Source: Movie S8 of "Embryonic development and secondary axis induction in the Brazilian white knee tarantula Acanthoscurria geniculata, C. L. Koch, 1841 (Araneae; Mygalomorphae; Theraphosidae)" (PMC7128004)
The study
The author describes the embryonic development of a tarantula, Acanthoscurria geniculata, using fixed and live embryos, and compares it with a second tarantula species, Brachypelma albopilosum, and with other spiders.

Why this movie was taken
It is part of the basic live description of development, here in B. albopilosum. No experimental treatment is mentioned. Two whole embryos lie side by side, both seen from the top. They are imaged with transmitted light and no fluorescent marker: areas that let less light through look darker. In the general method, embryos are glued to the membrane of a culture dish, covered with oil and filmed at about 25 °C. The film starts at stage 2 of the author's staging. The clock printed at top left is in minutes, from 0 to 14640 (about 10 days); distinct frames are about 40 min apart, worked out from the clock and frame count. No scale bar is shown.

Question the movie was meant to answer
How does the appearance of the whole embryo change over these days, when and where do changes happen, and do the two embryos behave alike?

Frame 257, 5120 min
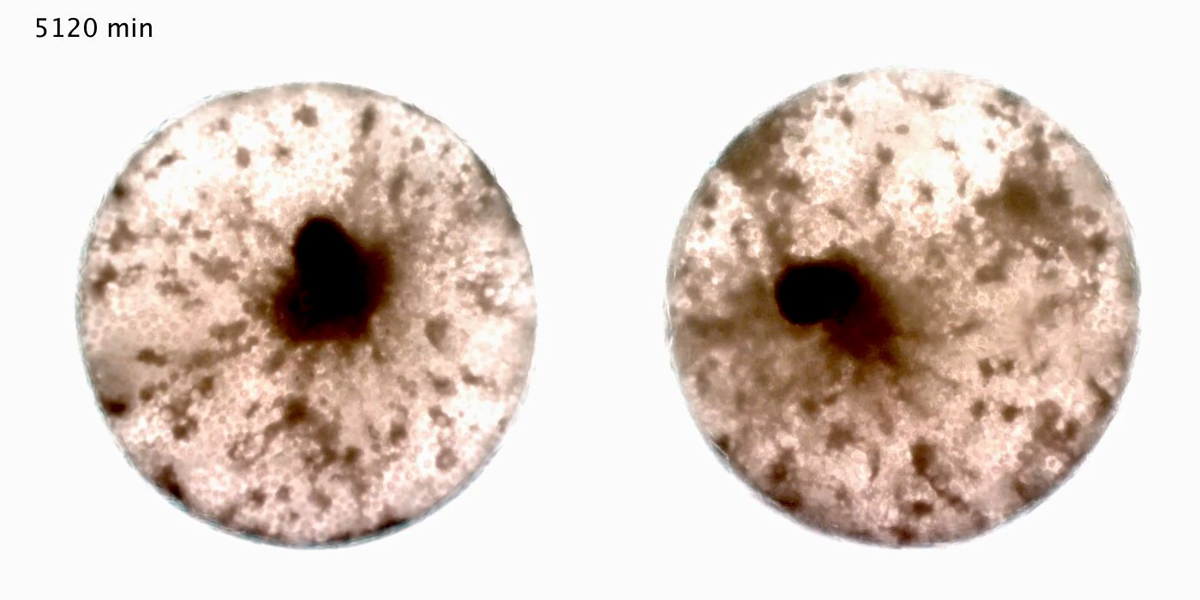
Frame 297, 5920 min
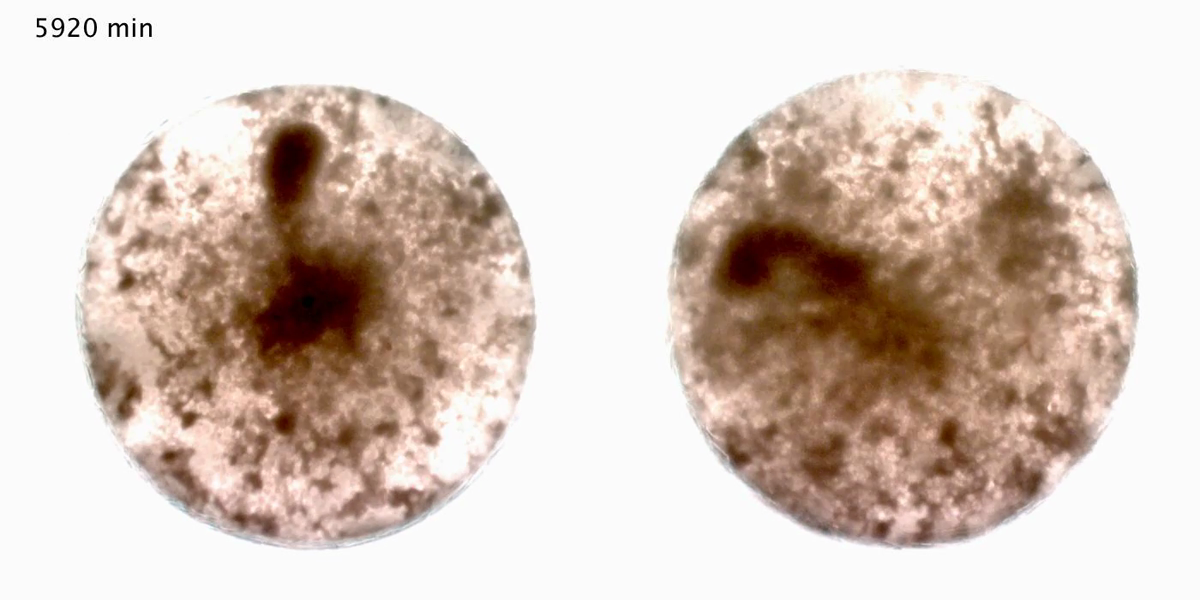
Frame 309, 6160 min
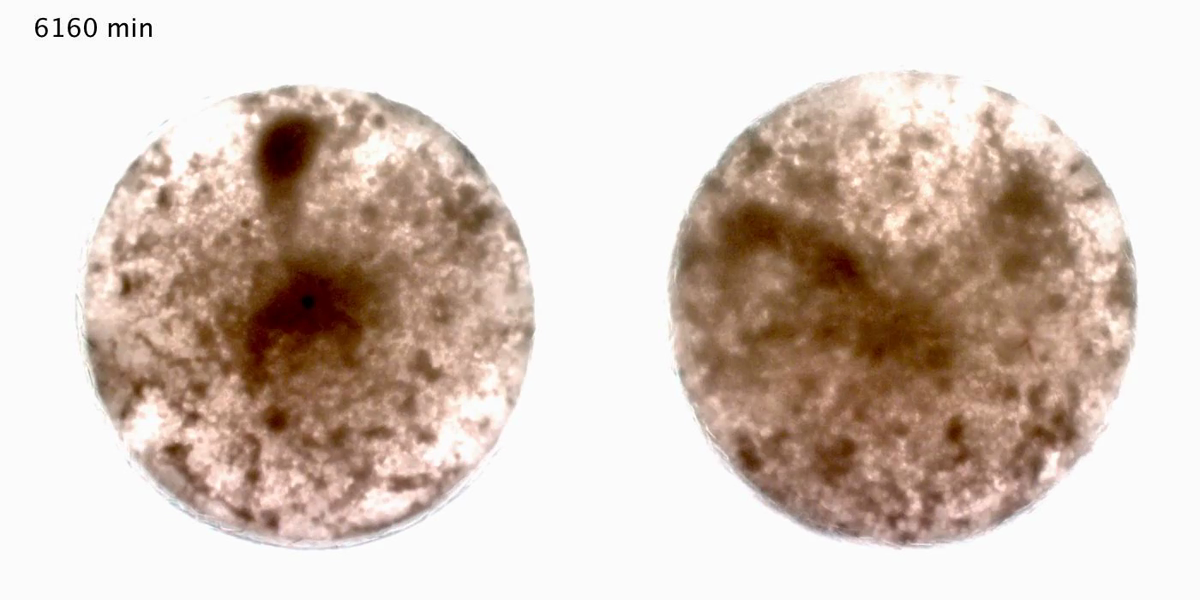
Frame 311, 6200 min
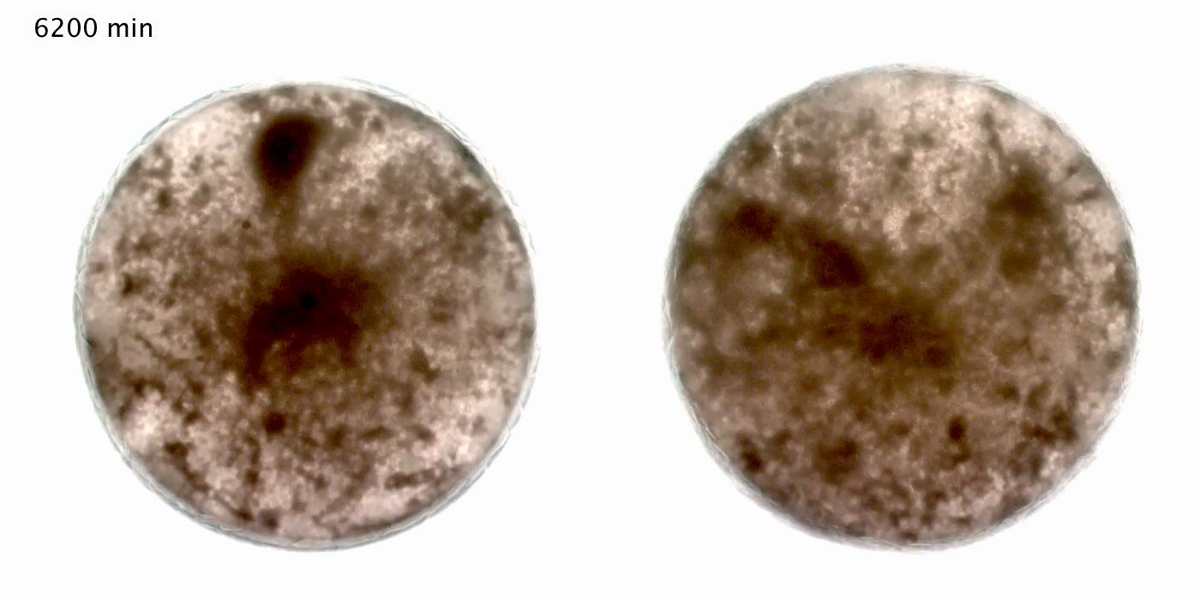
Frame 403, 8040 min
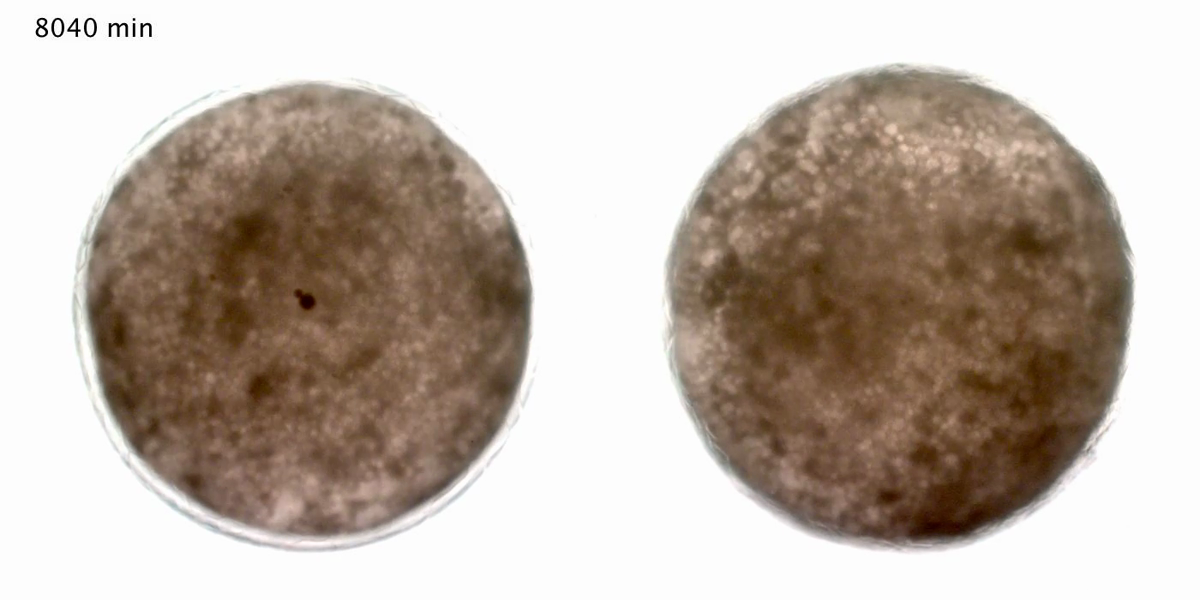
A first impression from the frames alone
The second embryo's probable cumulus breaks into pieces short of the visible margin, unlike the first. Seen: at 5840-5920 min the second embryo has a hooked, broad-tailed body. By 6160-6240 min this is an outer fading patch plus a denser inner knot, well inside the outline. The first embryo's body stays compact and reaches the margin by about 6680 min. Both then show a pale sector. Inference: the endpoint of migration may be set by the disc rim, which differs with viewing angle, or a cumulus may disperse early and still open the dorsal side.

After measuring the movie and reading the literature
Two tarantula cumuli loosen, hours apart
In two tarantula eggs filmed side by side, the moving clump of cells that sets the back side loosened inside the visible outline in both eggs, five to nine hours earlier in one of them; whether that one broke up before reaching its normal goal cannot be told, because the goal is not visible in the film.

The test that would settle this finding is missing: nothing in the film marks the germ-disc rim, gives depth or follows single cells. So the cause of the difference between the two embryos stays open, and no calls remain to go further.

The cumulus is the migrating cell cluster that breaks the disc's radial symmetry and opens the dorsal side. In embryo 2 its head loses most of its darkness between 5840 and 6160 min at projected radius about 0.65. That precedes a display step at 6160-6200 min, and embryo 1 stays dark meanwhile. The early fade is real, in 1 of 2 embryos.

The contrast drawn with embryo 1 is too strong. Its head is compact only to about radius 0.73 at 6240 min, then weakens and widens on its way out. In 2 of 2 embryos the head weakens inside the outline and a pale sector follows. By eye, embryo 2's 'inner knot' is the older central thickening and trail, not a fragment. Shifting the traces by 320-520 min aligns them, but the curves are smooth and there are two embryos.

Several measurements go against a simple time shift. The gap from head loss to pale sector is 200 min in embryo 2 and 80 min in embryo 1. Embryo 2's darkness-weighted mean radius reaches 0.71 by 6560 min, while embryo 1's reaches 0.90. Only embryo 2's darkest point nears the edge, where an older clump may confuse it. Embryo 2 also fades at a smaller projected radius, and its control sectors are uneven.

Projected radius is a weak guide to the rim. Two other top views, both A. geniculata, have the cumulus near loss at about 0.9 (S7) and 0.73 (S12, grafted, loss judged by eye). Embryo 2's thickening first appears near the left edge, which fits tilt.

The source paper already describes the event: migration stops at the equator, then the cells separate and spread over the dorsal field. Cupiennius shows the same order, and Latrodectus and Cheiracanthium a similar one. A curved trail appears in one fascin-stained embryo of Fig. 4c. In Parasteatoda, Ets4 knockdown disperses the cumulus, possibly too early to open the disc.

Ordinary stage 5-6 dispersal in both embryos is the best reading, about 72%. Dispersal before the rim in embryo 2 is about 18%. What is left as new is a sibling difference in timing and trail shape, counted once and unexplained.

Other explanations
1. Dispersal of embryo 2's cumulus before the rim, with the dorsal side still opening (about 18%). For: smaller projected radius and angle, longer gap between head loss and pale sector, most dark material not followed to the margin, hook. Against: a pale sector still opens beside the fade site and paired limbs form later; projected radius is not rim distance. Not excluded: 1 embryo, no rim marker.
2. Head intact but deeper in yolk or out of focus (about 7%). For: transmitted light gives no depth, and no focus series exists. Against: local darkness falls below the embryo median and the shape turns into an arc.
3. Display artefact (about 3%). For: the step at frames 309-311. Against: embryo 2's OD falls 1.27 to 0.49 before it while embryo 1 stays above 1.1.
Why embryo 2 is earlier (age, local temperature, faster migration) is untested. Time from start of migration was not measured separately for each embryo.

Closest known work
Nearest: PMC7128004 (opened, passages): same event, including this movie; dispersal at the equator and spreading over the dorsal field. Left as new: only an untested timing and shape difference between two siblings.
PMC3141654, Cupiennius salei (opened, passages): the cumulus reaches the equator, disintegrates, and tissue between it and the primary thickening spreads sideways to form the dorsal field. Same order, other species.
PMC4618530, Latrodectus and Cheiracanthium (opened, passages): cumulus cells disperse as the dorsal field forms, at the disc edge or an equivalent position.
PMC5574703, Parasteatoda Ets4 knockdown (opened, passages): cumulus cells disperse, and the authors think possibly too early to open the disc. Differs: unmanipulated here, and a pale sector and limbs follow. This does not show that dispersal here was on time.

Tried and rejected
First darkest-point tracking followed the central thickening in embryo 1; replaced by masked tracking, which is mask-limited before about 5600 min. Embryo 2 tracking after frame 303 follows the arc. Early OD near 1.9 is limited by the black floor. Spherical angles are unreliable because side views show a flattened top. S7 tracking jumped to the rim at 5400, 5760 and 5940 min. S12 tracking did not register the loss. Dropped from the first version: that embryo 2's residue as a whole goes to the margin, that the pale sectors keep the same schedule, and that the reader's interpretation is unsupported (one of its two options is my favoured reading).

